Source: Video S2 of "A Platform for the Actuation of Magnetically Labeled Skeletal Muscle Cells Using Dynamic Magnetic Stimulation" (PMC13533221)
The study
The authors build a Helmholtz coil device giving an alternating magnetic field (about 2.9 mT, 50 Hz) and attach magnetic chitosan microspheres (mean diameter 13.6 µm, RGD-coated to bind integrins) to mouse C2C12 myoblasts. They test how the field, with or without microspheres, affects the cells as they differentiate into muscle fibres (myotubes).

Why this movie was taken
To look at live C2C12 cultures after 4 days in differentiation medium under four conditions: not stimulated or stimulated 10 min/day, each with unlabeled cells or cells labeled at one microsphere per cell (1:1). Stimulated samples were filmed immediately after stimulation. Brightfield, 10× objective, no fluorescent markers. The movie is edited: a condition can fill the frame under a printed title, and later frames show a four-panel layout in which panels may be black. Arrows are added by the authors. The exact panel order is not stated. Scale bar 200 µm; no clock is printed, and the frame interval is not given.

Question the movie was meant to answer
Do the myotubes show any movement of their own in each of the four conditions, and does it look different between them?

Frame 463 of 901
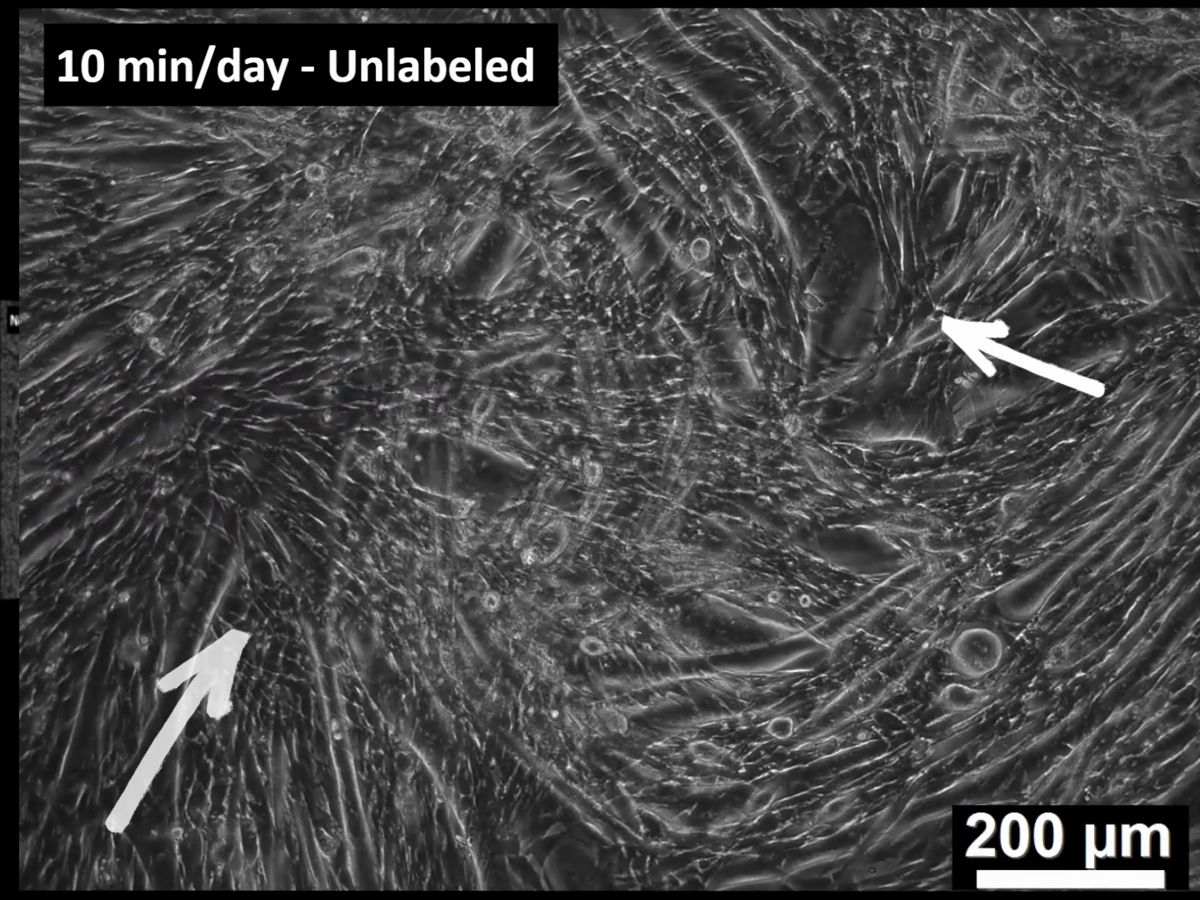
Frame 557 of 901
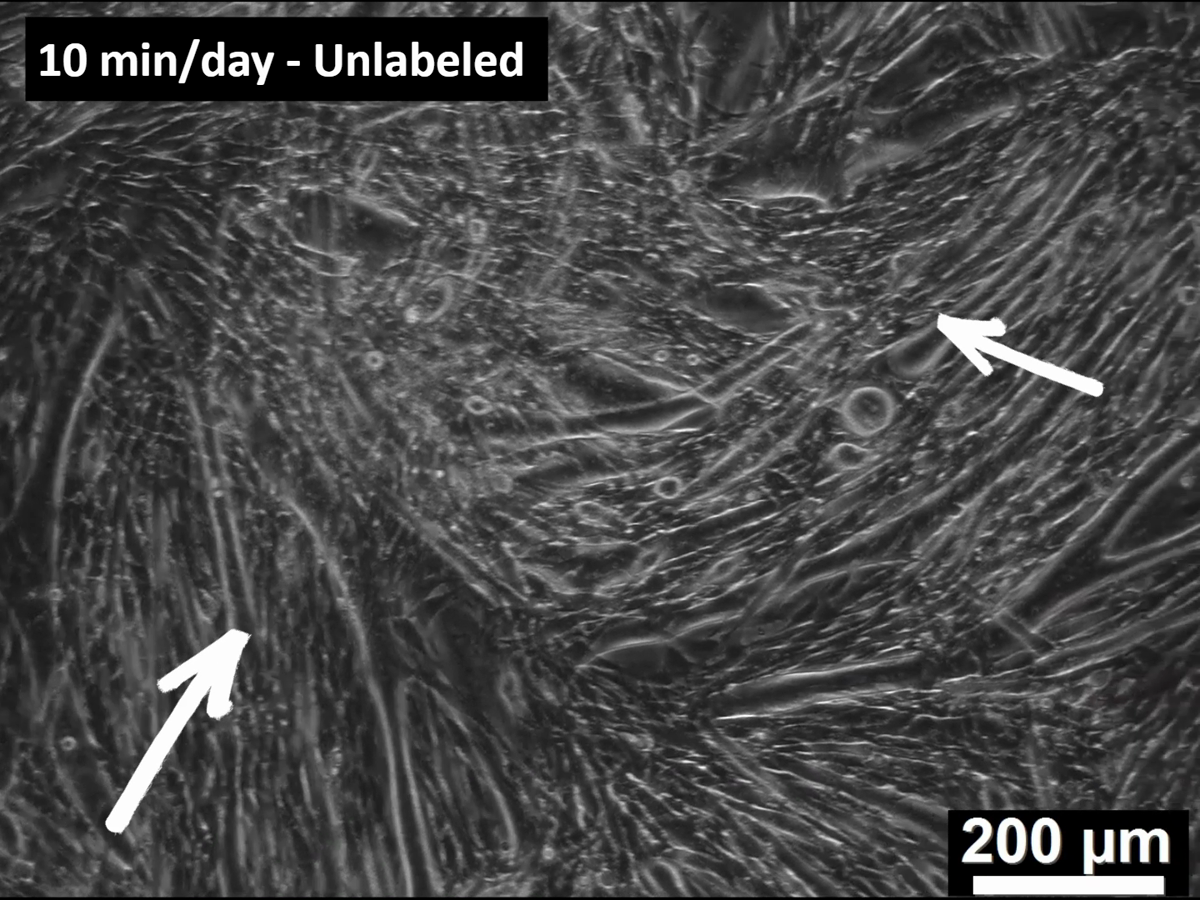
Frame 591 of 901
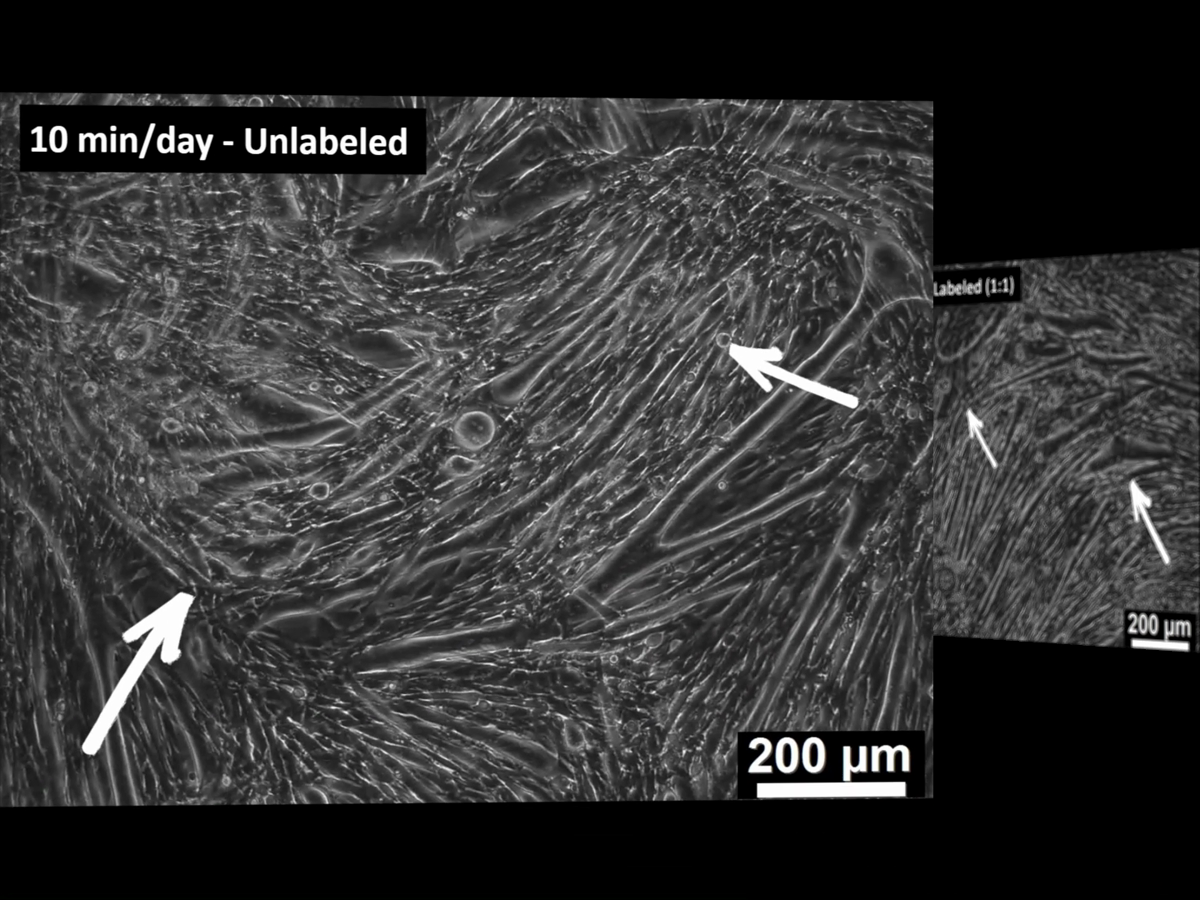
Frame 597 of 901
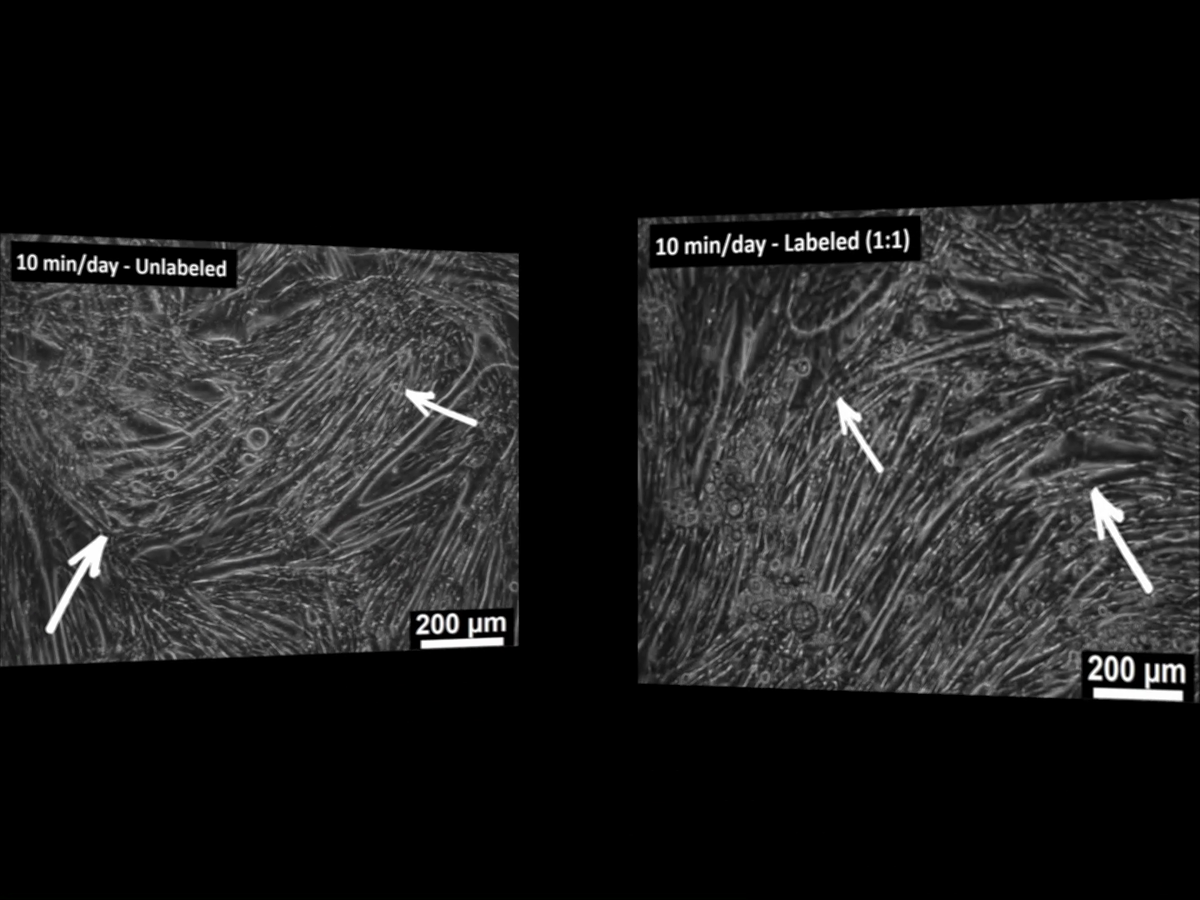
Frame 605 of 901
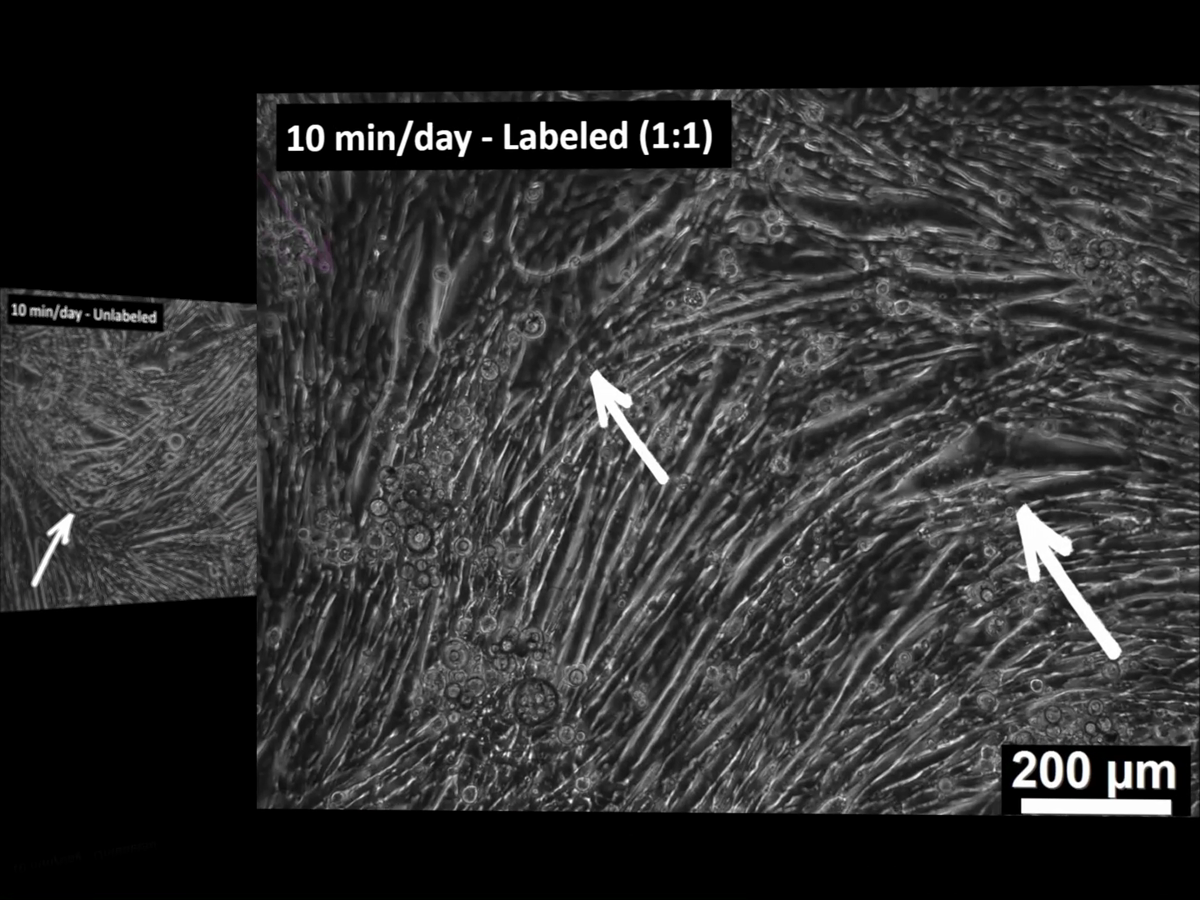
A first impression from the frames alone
Differently oriented tubes hundreds of micrometres apart beat in step. Measured in the movie: sites about 600 µm apart peak within about two frames of each other, and neighbouring tubes in the unlabeled field-exposed layer are pulled in opposite directions within the same beat. Established knowledge: mature skeletal fibres are electrically separate, while developing myotubes can express gap junctions. Inference: the layer may act briefly as an electrically connected sheet, or a beat in one tube may trigger others mechanically. One strong group dragging quiet tubes is the main alternative, though opposed pulls suggest more than one contracting group.

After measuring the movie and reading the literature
Muscle tubes pointing different ways beat together
In each of two field-exposed muscle cultures, one filmed patch contains separate shortening spots about 800 µm apart that twitch within a fraction of a video frame of each other; what links them was not tested.

The cause of this beating in step could not be tested: the movie has no voltage or calcium signal, no blocker and no visible cell borders. What can be tested is whether the beating is really in step, and whether more than one group contracts. Both hold, firmly in one field and on thinner evidence in the other.

In the filmed patch with field and microspheres, one rhythm carries 93% of all motion. Its five beats are uneven, 18.2, 19.4, 21.6 and 18.9 frames apart, and 96 of 99 moving blocks repeat that pattern; 97 of 99 start within half a frame of the average beat. Neighbouring blocks are not independent, and four intervals is few. Strong sites agree within about 0.14 frame; weak edges trail by up to 0.45. Artificial delays of half a frame or more were recovered.

Opposed pulls, the first reader's argument for several groups, do not prove it: the two ends of a single beating line also pull oppositely, and such a line can exceed 600 µm. A better sign is the number of points toward which tissue is drawn. The microsphere field has four, with still or stretched tissue between. In the unlabeled exposed field, two of four paths show a clear point, about 860 µm apart; the others do not. There the stage moves for most of the clip, so timing rests on one full-resolution upstroke, 14 of 14 sites within 0.21 frame, and one coarser beat. Each unexposed field has a single beating line.

One group dragging everything is thus unlikely, although much weak movement may be drag. An elastic model did not settle the number of groups. Stretch passed from tube to tube fits poorly, since strong sites start together within a few percent of the twitch rise. An electrical signal fits better, through joined tubes or one branched tube; brightfield cannot tell them apart.

The source passages read report contraction but no timing; the figures could not be viewed. Nearest is rat myotube work with near-simultaneous firing over 0.8 mm and the same ambiguity; mouse cultures synchronise across millimetres, and C2C12 on soft gel looked "more concerted" by eye. New here is only the measured timing in day-4 C2C12. One chosen field per condition cannot show that exposure caused it.

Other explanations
1. One strong group drags quiet tissue (about 15%). For: drag gives near-zero lag and trailing edges; much of the weak motion may be drag; 2 of 4 paths in the unlabeled field show no clear second centre. Against: 4 centres with still or stretched tissue between in the microsphere field, 2 centres about 860 µm apart in the other.

2. Mechanical relay, stretch of one tube triggering the next (about 12%). For: tubes are attached. Against: strong-site lags are about 6% or less of the 20-80% rise time of about 2.3 frames. Not excluded; the threshold is unknown.

3. Independent tubes with the same rate by chance (about 2%). Against: shared uneven intervals, though only 4 intervals. In the unlabeled field, too few beats to test.

4. Vibration, registration or compression artefact (about 1%). Against: still regions between movers, two methods agree, injected delays recovered.

5. Direct magnetic drive (about 2%). Filmed after stimulation; unexposed fields also beat.

6. Shared chemical cue (about 3%): inferred too slow for sub-frame timing.

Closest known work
Nearest: PMC5095645 (opened). Primary rat myotubes; near-simultaneous bursts over 0.8 × 0.8 mm from day 3-4 after replating; authors propose coupling by incomplete fusion, or branches of one cell. Same scale, age and ambiguity; differs in cells and in using electrodes.

PMC6190753 (opened): primary mouse myotubes, synchronised spiking across a 3.85 × 2.10 mm chip in 9 of 9 cultures, about 0.2 m/s. Differs: weeks in culture, electrical data.

PMC7411013 (opened): C2C12 on soft gelatin, spontaneous contractions from about day 10, "more concerted" on softer gels, not stringently analysed. Same cell line; no timing.

PMC5457768 (opened): 0.5-1.0 mT low-frequency fields raise connexin 43 and dye coupling in differentiating C2C12 cells. No contraction timing in the passages read.

Left as new: motion-based timing of several shortening centres in day-4 C2C12. PMC5593883, PMC6555731 and PMC12717204 were search hits only, not opened.

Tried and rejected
Travelling wave: plane fit to lags has R² 0.013, so no simple direction. 20/50/80% crossings did not separate conduction delay from passive trailing in the weak zones.

Opposed pulls as proof of several groups: rejected. The single beating line in the unexposed unlabeled field also has ends pulling oppositely at 300-600 µm (8 of 8 pairs), and 600 µm fits inside its 742 µm. Convergence centres were counted instead.

Elastic-sheet source count: inconclusive.

Threshold counting of shortening patches: threshold-dependent, with one strong spot at an arrow edge; not relied on. The strongest left-tube value in the unlabeled field lies some tens of pixels from that arrow, so its exact size is uncertain.

Pan frames of the unlabeled field: registered, beats not extracted. One panel site (correlation 0.545, no onset) was treated as a scale-bar artefact; another low-correlation site at 827-859 (0.617) also lies on overlay.

Field effect: rejected; one selected field per condition.

